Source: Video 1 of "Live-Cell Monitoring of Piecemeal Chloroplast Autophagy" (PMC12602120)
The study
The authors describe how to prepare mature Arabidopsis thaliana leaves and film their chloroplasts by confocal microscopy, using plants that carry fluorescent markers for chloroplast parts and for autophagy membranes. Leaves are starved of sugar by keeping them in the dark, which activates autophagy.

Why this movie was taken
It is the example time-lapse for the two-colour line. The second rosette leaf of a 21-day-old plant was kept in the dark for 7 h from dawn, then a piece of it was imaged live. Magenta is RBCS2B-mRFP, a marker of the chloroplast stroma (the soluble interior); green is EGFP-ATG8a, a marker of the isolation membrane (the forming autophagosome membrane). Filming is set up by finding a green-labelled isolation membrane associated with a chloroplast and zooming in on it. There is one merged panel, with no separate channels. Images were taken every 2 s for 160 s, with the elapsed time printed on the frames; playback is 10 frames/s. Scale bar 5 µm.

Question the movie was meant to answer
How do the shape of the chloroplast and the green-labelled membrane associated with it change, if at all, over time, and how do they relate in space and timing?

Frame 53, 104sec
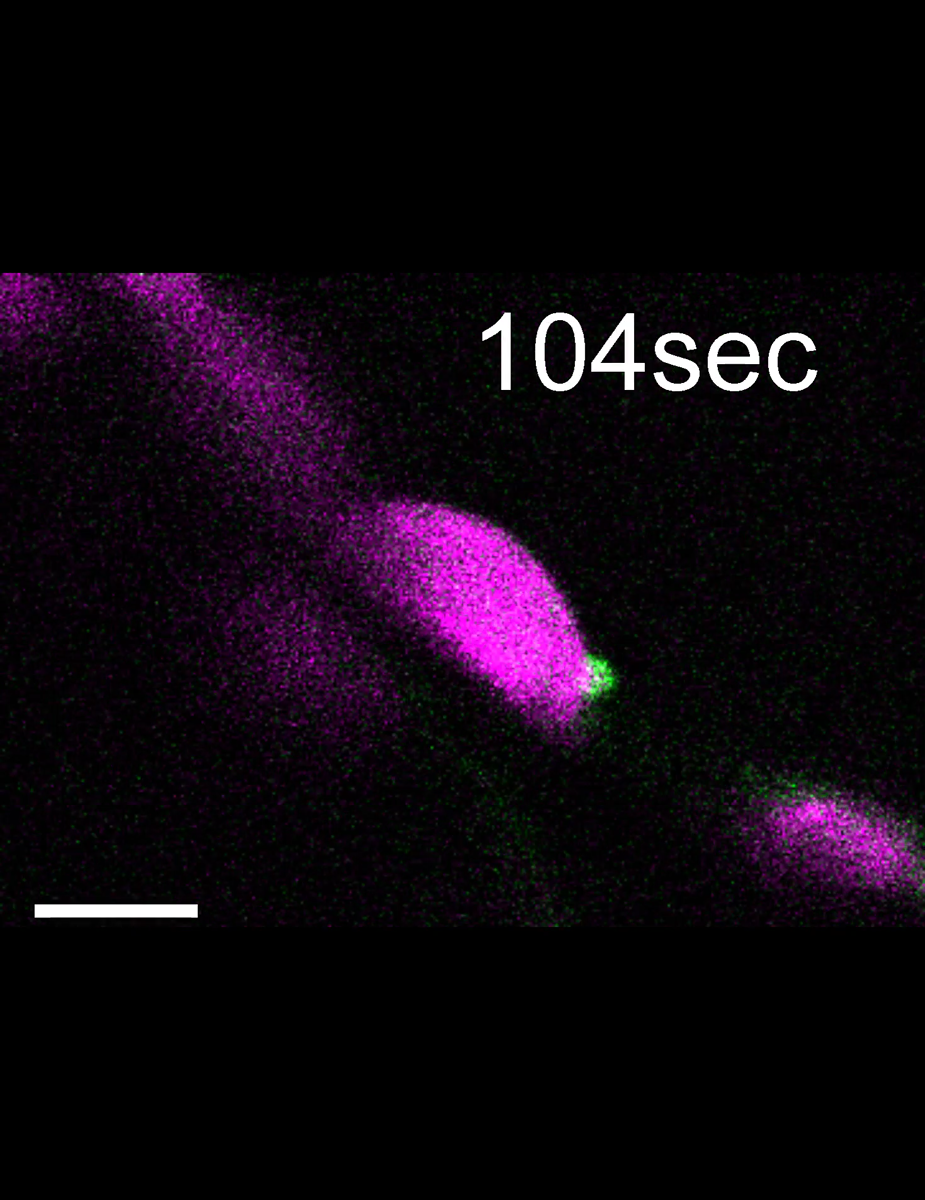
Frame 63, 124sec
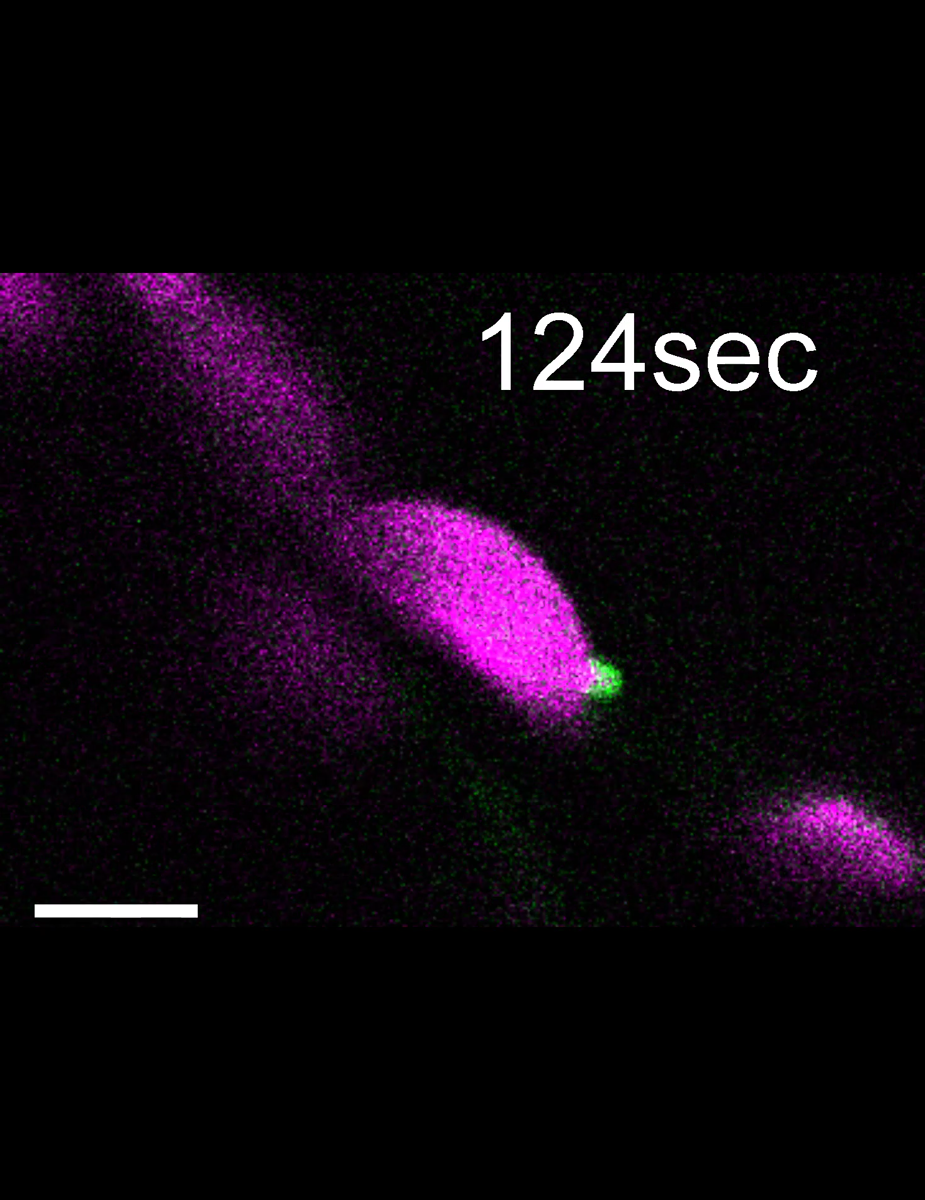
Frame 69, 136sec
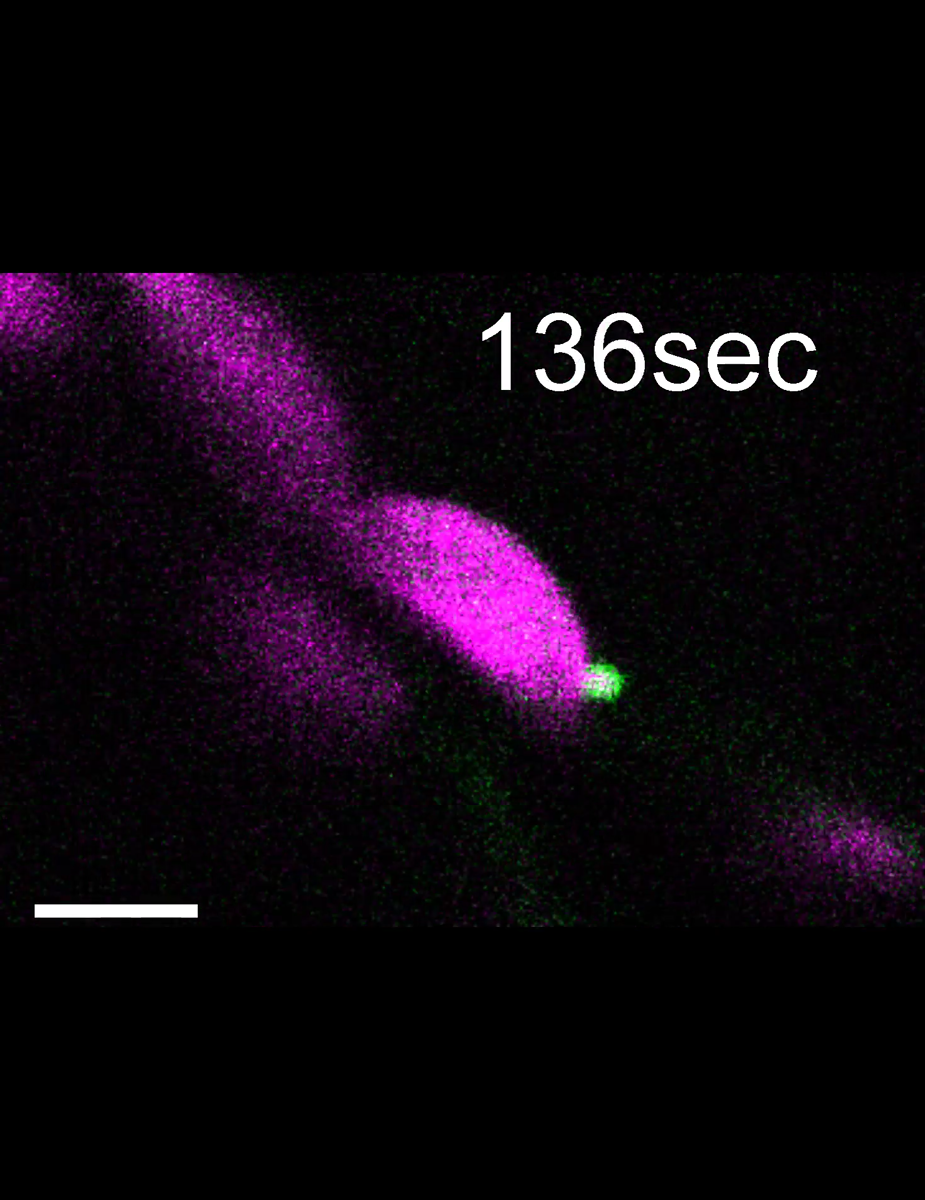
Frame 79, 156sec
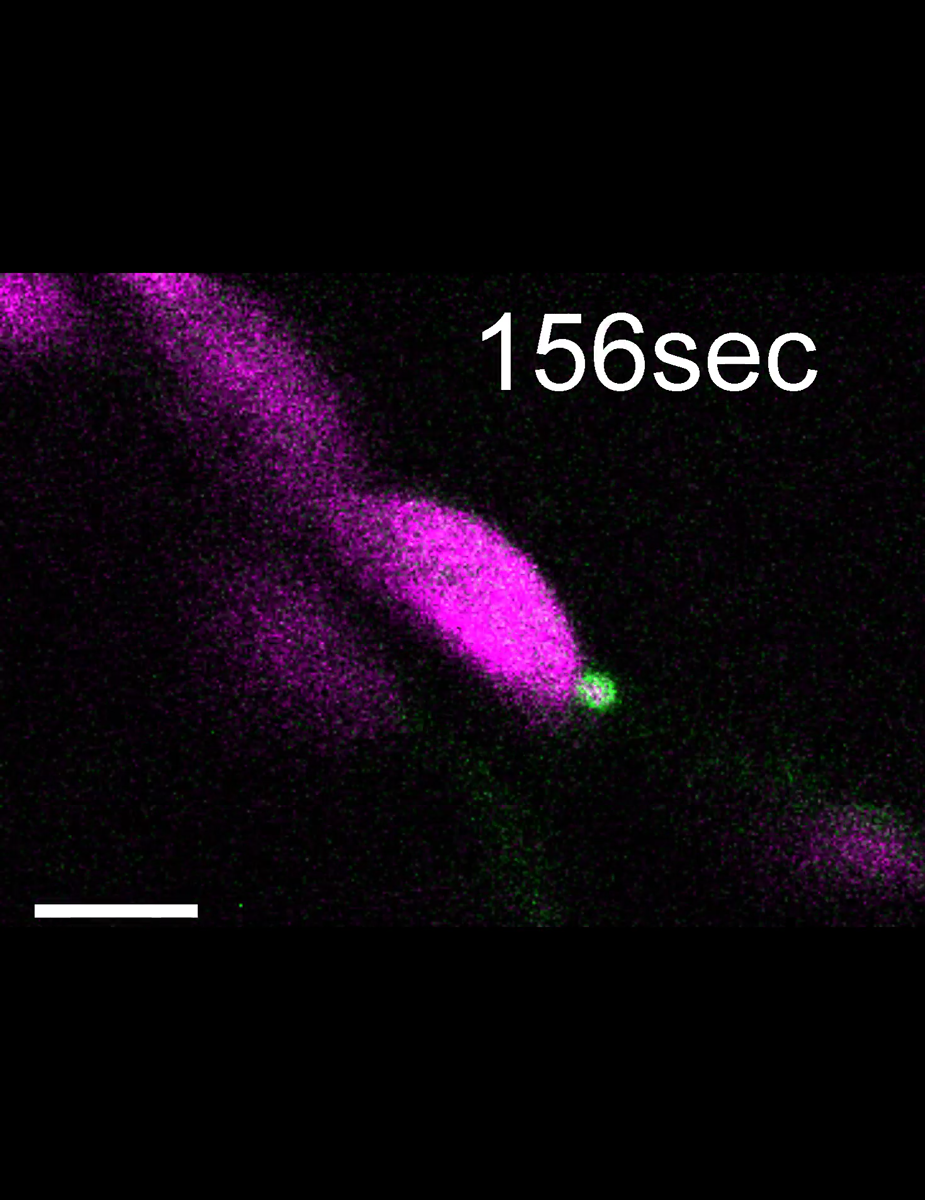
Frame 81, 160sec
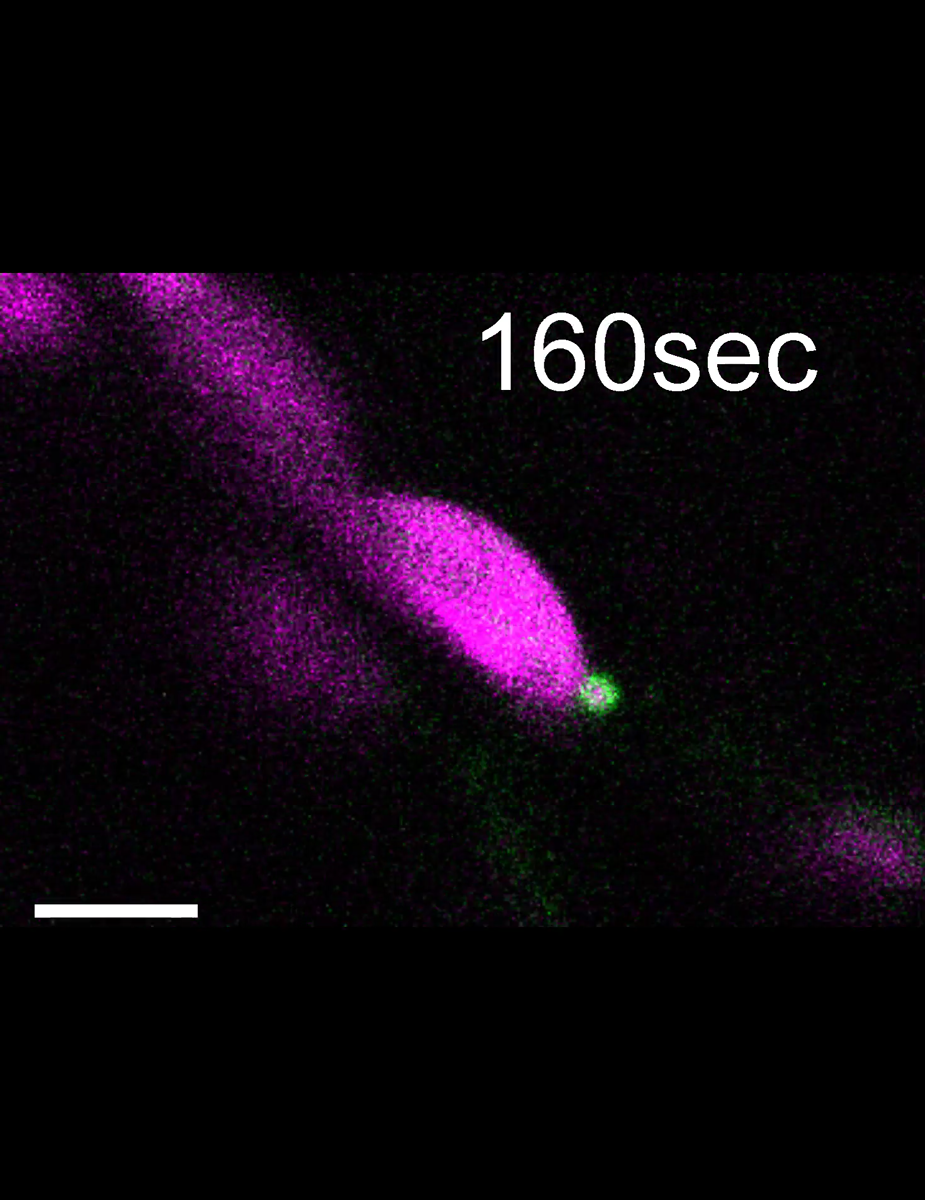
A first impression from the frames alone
The stromal waist appears after ATG8a has reached the parent-facing side of the bud. Seen: the ATG8a notch facing the chloroplast fills at about 126–136 s while the stalk is still about 0.8 µm wide; the stalk then narrows to about 0.5 µm by 148–152 s, with a ring around a stromal core and no clear gap through 160 s. Inference: the closing rim of the membrane may squeeze the neck, or it may recruit a scission machine; an internal stromal constriction that precedes wrapping fits this order less well. Established: the chloroplast-division protein DRP5B is reported not to be needed for this fragmentation (PMC11542923). Caveat: neighbours fade or brighten at about 130–136 s, so a focal step coincides with the apparent closure, and the waist is near the resolution limit.

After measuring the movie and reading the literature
Neck seen after apparent closure; focus shifts confound
In the one chloroplast bud filmed, a visible neck appears about 10-20 seconds after the wrapping autophagy membrane seems to reach the chloroplast side, but the focus shifted at the moment of apparent closure and the bud was moving outward as the neck appeared, so the movie cannot show that closure comes first or causes the pinch.

The test that this claim most needs came out against it. The membrane seems to close behind the bud at 131 s, but neighbouring chloroplasts and the parent's lower tip change brightness together at 132-134 s: the focal plane, or the cell, moved. A simulated tilted, open cup gives a similar jump when the plane moves by about half a micrometre. The other tests it needs, a z-stack, a second event, an envelope marker and bleaching of the bud, cannot be run here.

What is seen, in 1 of 1 bud, is an order of appearances. Parent-facing ATG8a goes from about 0.2 of the lateral signal near 96 s to 0.5 by 126 s and 0.8 by 134 s. The stalk is about as wide as the bud at 136-140 s (ratio 0.96, 0.85-1.00) and narrower at 148-160 s (0.67, 0.58-0.75). This late waist survives three thresholds and four axes, but its width does not: 0.34 to 0.71 um at the end. The neighbours are flat in that period, so the waist is not the focal step itself.

Several measurements go against a closure-then-squeeze reading. Stalk width follows how far the bud has moved out (r = -0.92), and a neck of constant width gives the same change in simulation as the bud clears the edge. Only a small part, 0.59 to 0.49 um from 144 to 148 s, occurs at unchanged position. The intensity dip along the axis is already 0.76 at 112-120 s, and gives no late waist. The base had been narrowing since 96 s. That early narrowing, and the early ATG8a rise, in turn overlap a smaller focal change at 102-110 s, so they do not prove concurrency either.

I favour concurrent wrapping and narrowing with a waist that is resolved late (about 60%, inferred); strict closure first is about 15%. Force, scission machinery and completed closure are untested, and nothing is claimed for other buds.

The paper describes this event as concurrent. Fig. 3C samples it every 20 s, with sphere and bud both visible by 140 s; Figs 1 and 2 and the overview do not show it. The nearest opened paper, PMC11542923, already reports membrane first, then bud, then sphere, called synchronous and not needing DRP5B. PMC11423663 already suggests, for mitophagy, that closure may substitute for Dnm1-like constriction. What is left is a 2 s account of one neck whose order is unresolved.

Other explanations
1. Closure first, then the rim squeezes or recruits scission (first reader). For: midpoint of the green jump 131 s, waist at 142-152 s in steady focus; stalk falls from 0.59 to 0.49 um (144 to 148 s) with bud position almost unchanged (1.02 um), and a two-variable fit leaves -0.007 um/s after bud position. Against: the green time is confounded by focus; bud position and time are themselves correlated (r 0.8) in 12 overlapping averages, so that fit is weak. About 15%.
2. Apparent closure is a focal change on a tilted, open cup. In simulation a 30-45 degree tilt and a 0.4-0.6 um focal move raise the ratio 0.25 to 0.62 or 0.49 to 0.85. Contributes to the jump 65%; whole explanation 25%, now that the early rise also overlaps a focal change.
3. The waist is resolved, not formed. A constant 0.6 um neck in simulation goes from stalk/bud 1.0 to 0.69 when the bud centre moves from 0.3 to 0.5 um, and measured width follows bud position (r = -0.92). Against: the small 144-148 s change at constant position. About 45%.
4. Internal stromal constriction first. The axial dip already present at 112-120 s in one window leaves this open, although no width waist is seen then. About 15%.
5. Noise, axis choice or display. Order of the width waist survives three thresholds and four axes; size does not. About 5%.
(These are not exclusive; 2 and 3 can both hold.)

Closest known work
Nearest: PMC11542923 (passages opened; its figures and movies not opened). Same group and system: isolation membrane first, then protrusion, then an ATG8a-surrounded sphere; Fig. 6C plots ATG8a axis ratio and bud area and concludes they are synchronous; DRP5B not required. Left over: parent-facing ATG8a and neck width at 2 s, in one bud, with unresolved order.
PMC11423663 (passages opened): states for mitophagy that autophagosome closure might play a role similar to constriction by Dnm1. Same idea, other organelle, no neck timing.
PMC10659188 (passages opened): Yep1 loss in fission yeast leaves nucleus-derived cargo joined by its outer membrane and unenclosed. Links separation with enclosure; different organelle.
PMC6054611 and PMC11187125 (seen in search a check only, not opened): ESCRT/CHMP2A and ALIX/CaLB1 in closure or maturation.

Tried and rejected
My earlier statement that wrapping and base narrowing began before any focal change is withdrawn: a smaller change at 102-110 s overlaps them. Logistic fits of stalk width were unbounded (midpoint 95% 102-130 s, up to 137 s for the half-maximum width), so no closure-to-waist lag is fitted. Axial dip gives no consistent waist timing. First parent-side sector depended on the green centroid; repeated from the distal edge. Simulations use assumed PSF and sizes: they show sufficiency only. Bud magenta drops about 177 to 155 after 144 s, but without z this is not read as loss of stromal exchange. Not possible here: z-stack, envelope marker, photobleaching, closure mutants, a second event.

